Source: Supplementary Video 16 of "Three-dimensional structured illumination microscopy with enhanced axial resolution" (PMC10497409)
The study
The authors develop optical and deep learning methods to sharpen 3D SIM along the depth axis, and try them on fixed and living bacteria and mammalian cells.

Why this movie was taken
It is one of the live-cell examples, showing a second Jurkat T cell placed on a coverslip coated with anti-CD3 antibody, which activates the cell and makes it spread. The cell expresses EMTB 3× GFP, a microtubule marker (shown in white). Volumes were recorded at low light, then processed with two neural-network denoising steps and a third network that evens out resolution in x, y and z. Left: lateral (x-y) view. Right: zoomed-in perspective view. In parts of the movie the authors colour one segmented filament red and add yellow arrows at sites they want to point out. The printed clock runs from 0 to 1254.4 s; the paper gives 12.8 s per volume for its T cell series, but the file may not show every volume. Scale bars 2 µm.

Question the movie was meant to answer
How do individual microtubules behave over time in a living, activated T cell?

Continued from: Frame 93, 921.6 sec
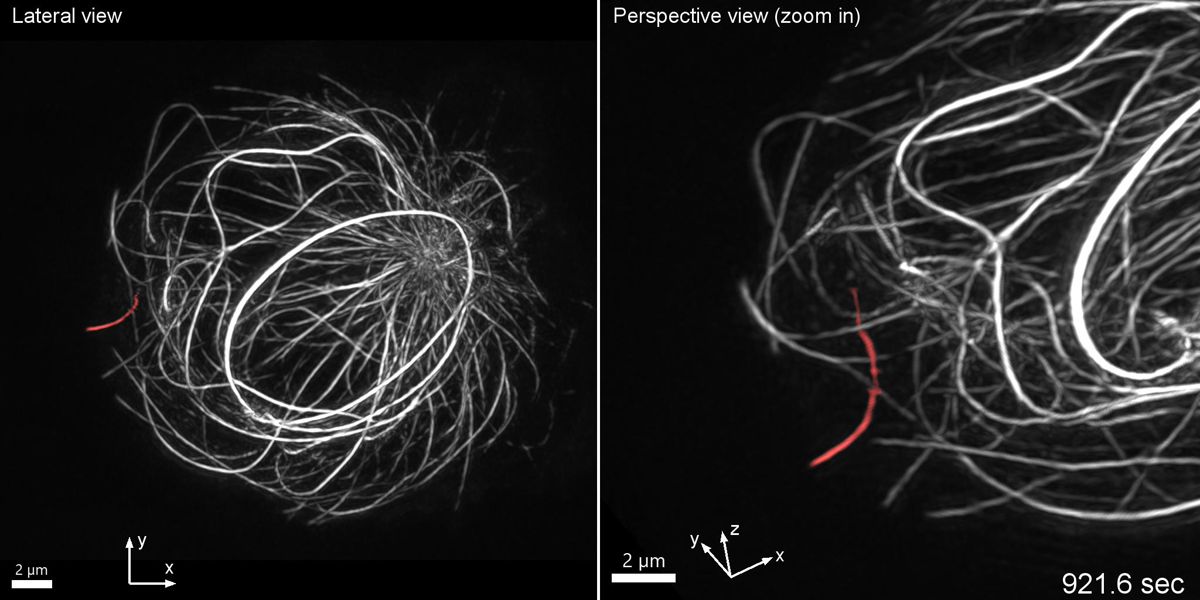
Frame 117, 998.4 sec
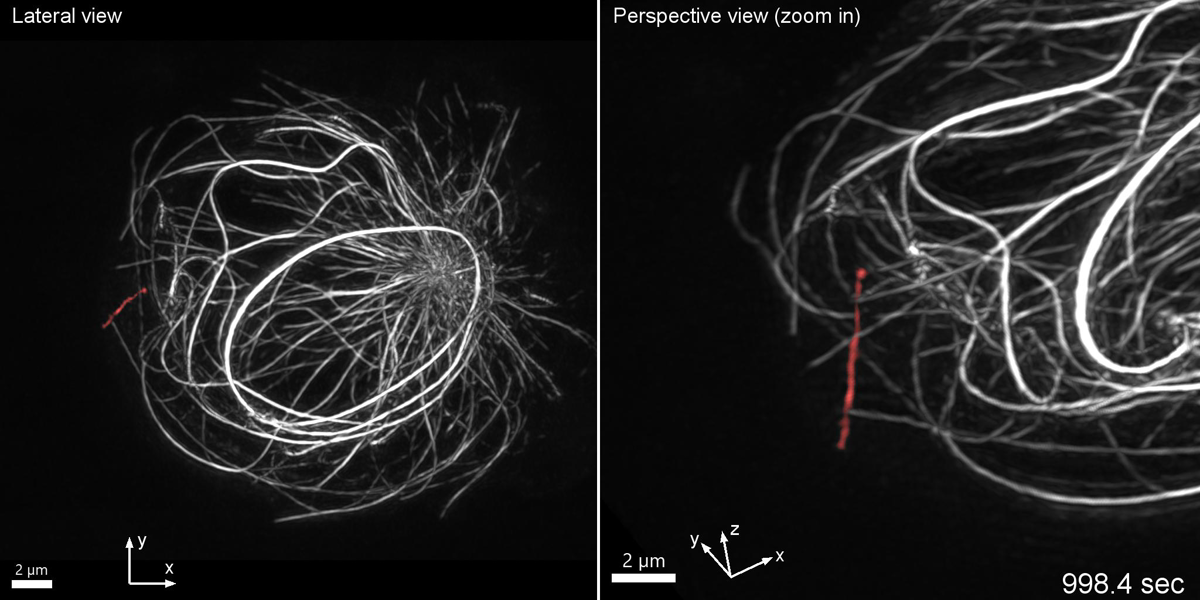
The coloured microtubule stops growing and abruptly shortens, and it may have broken. By the perspective bar it lengthens from about 6.5 to 7 µm by 947 s, then gains almost nothing by 972.8 s, while its smooth curve sharpens into the elbow the authors mark. By 998.4 s the piece beyond that elbow, roughly 1.5–2 µm, is gone in both views, while its inner end stays near its old position. The new end lying so close to the elbow favours breakage or severing where curvature was highest. Catastrophe explains it too: in Jurkat cells the kinesin KIF21B pauses growing ends, often just before catastrophe, and shrinkage is modelled at about 1 µm/s (PMC7817182), fast enough to remove far more than this in 25.6 s. No detached piece is evident to settle it.

Filaments now leave the upper loop's corner tangentially toward the lobe's edge, by growth or sliding. The junction's inner arm straightens, so tension is plausible again. Around the aster, microtubules project about 1–2 µm further outward on the side away from the lobe, while the aster shifts by roughly 0.7–0.9 µm and the nearby top of the large loop by about half as much. Local reshaping or displacement of the centrosome could explain this.

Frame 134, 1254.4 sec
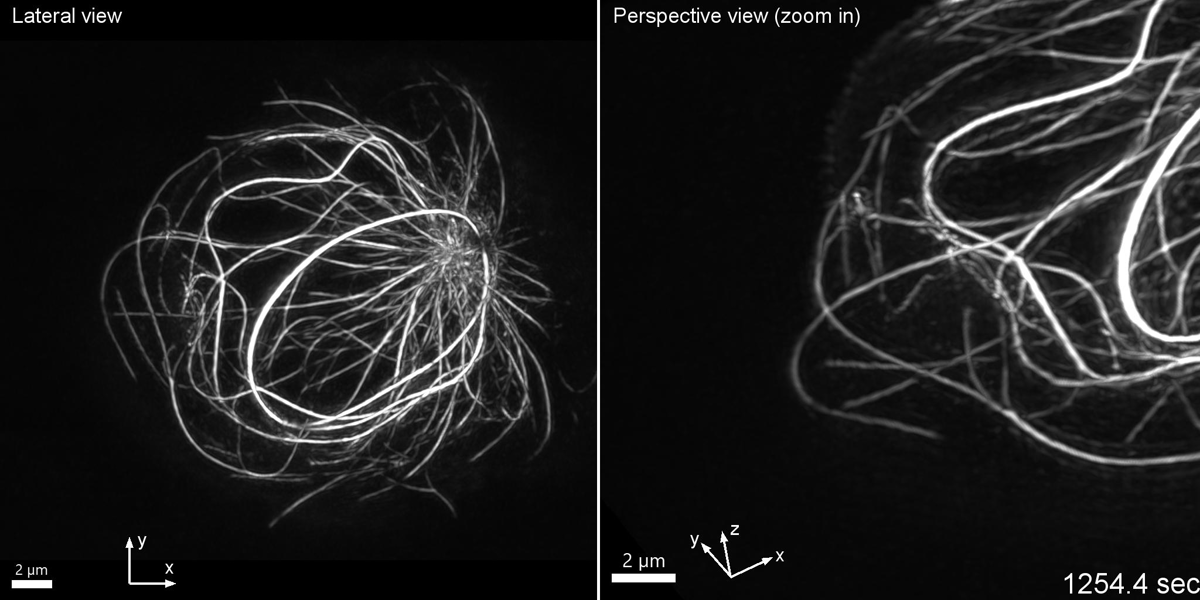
The microtubule array ends with its thin filaments extensively rearranged while its main bundles persist. By 1024 s I find no clear match for the tracked filament; it probably finished depolymerising, but its colouring has ended and a displaced remnant could escape me.

In the far lobe, a long microtubule runs outward past the Y junction and is bent at the edge by 1075 s. Its bend then stays nearly in place while its free end advances about 4–5 µm round the margin between 1126 and 1254.4 s, roughly 0.04 µm/s, and turns back into the cell. A fixed bend with an advancing end favours growth guided by the cortex, although sliding along a fixed curved path would look alike.

The Y junction survives, but its stem loses its terminal hook by 1177.6 s and runs straight into the marginal bundle, suggesting capture and alignment there, or tension. The short, bright, kinked pieces that have long lined the upper loop's limb thin out and now lie close against it; they may be severed microtubules.

The aster shifts by about 0.8 µm overall, first toward the upper loop and then, after 1177.6 s, about 0.4 µm away from the lobe. The large loop narrows mainly in that last period, while the upper loop sinks inward throughout. These unequal movements point to cell deformation or net pull on the centrosome, rather than simple drift.

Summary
A T cell's microtubules act as tracks and mechanical cables, shaped by growth and shortening, motors, crosslinks and a confining cortex. In this activated Jurkat cell, many radiate from one aster, almost certainly the centrosome, while thick bundles loop through the cell.

Thin filaments rearrange throughout. Bundles also remodel: one hooks in the far lobe (by 51 s) and splays into parallel strands (by 205 s), two marginal bundles join (by 256 s) and part by 333 s, and one then withdraws along the margin. The upper loop bends from about 410 s, and by 486 s it carries a Y junction that lasts to the end. A tracked filament lengthens, pauses, bends and loses its outer part (717–998 s).

From first to last frame the aster and large loop both shift roughly 2–2.5 µm away from the far lobe, whose array edge retreats further, by 4–5 µm, most of it between about 256 and 717 s. This shared movement makes drift or migration likelier than the individual shifts suggested. Local pulls on the centrosome may add to it.

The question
The movie answers it partly. Individual microtubules lengthen, pause, bend and shorten, while some join bundles. The coloured filament shows this best: by the perspective bar it goes from about 1.5 to 4 µm (716.8–819 s), stalls by 844.8 s, swings and bends by 870 s, reaches about 7 µm by 947 s, sharpens into an elbow by 972.8 s, and loses about 1.5–2 µm by 998.4 s. Absolute lengths are uncertain about 1.5-fold because the two views' scales disagree; the order of events and relative changes are firmer. It runs steeply through the cell's depth, and its outer end stalls near its lowest level, then advances along it, as expected if it met the cortex facing the coverslip. Its nearly fixed inner end supports growth at the outer tip, but could be where the filament leaves the imaged slab.

Whether it broke or underwent catastrophe is unresolved, as is its fate after 1024 s. Intervals of 25.6 s and a lattice marker hide tip dynamics elsewhere. One filament in one EMTB-expressing cell, without an unactivated control, cannot give general rates or show what activation changes.

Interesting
The Y junction survives from 486 to 1254.4 s while the loop around it deforms. It forms where an inward filament already met the bending loop at 461 s, and probably marks a firm crosslink or bundle branch point; I am fairly confident it is a physical link, not of its nature. Laser-cutting one arm would reveal tension, and imaging tagged crosslinkers or expansion microscopy could identify the link.

The tracked filament's inner end lies near a band of short, bright, kinked pieces at the base of the far lobe, apart from the aster; the band is present from early on and thins late. This could be a non-centrosomal organising site or severing debris, or the inner end may simply be cut off by the limit of imaged depth. My confidence is low. A deeper volume, with CAMSAP2, γ-tubulin and Golgi labels, EB3 comets, and imaging after nocodazole washout would distinguish them.

The large loop persists for 21 minutes amid constant turnover. It may be a long-lived bundle confined around the nucleus, or one stabilised by EMTB. Persistence is clear; the cause is not. Tubulin photobleaching, acetylation and nuclear staining, and comparison with low-EMTB or tubulin-labelled cells would test this.

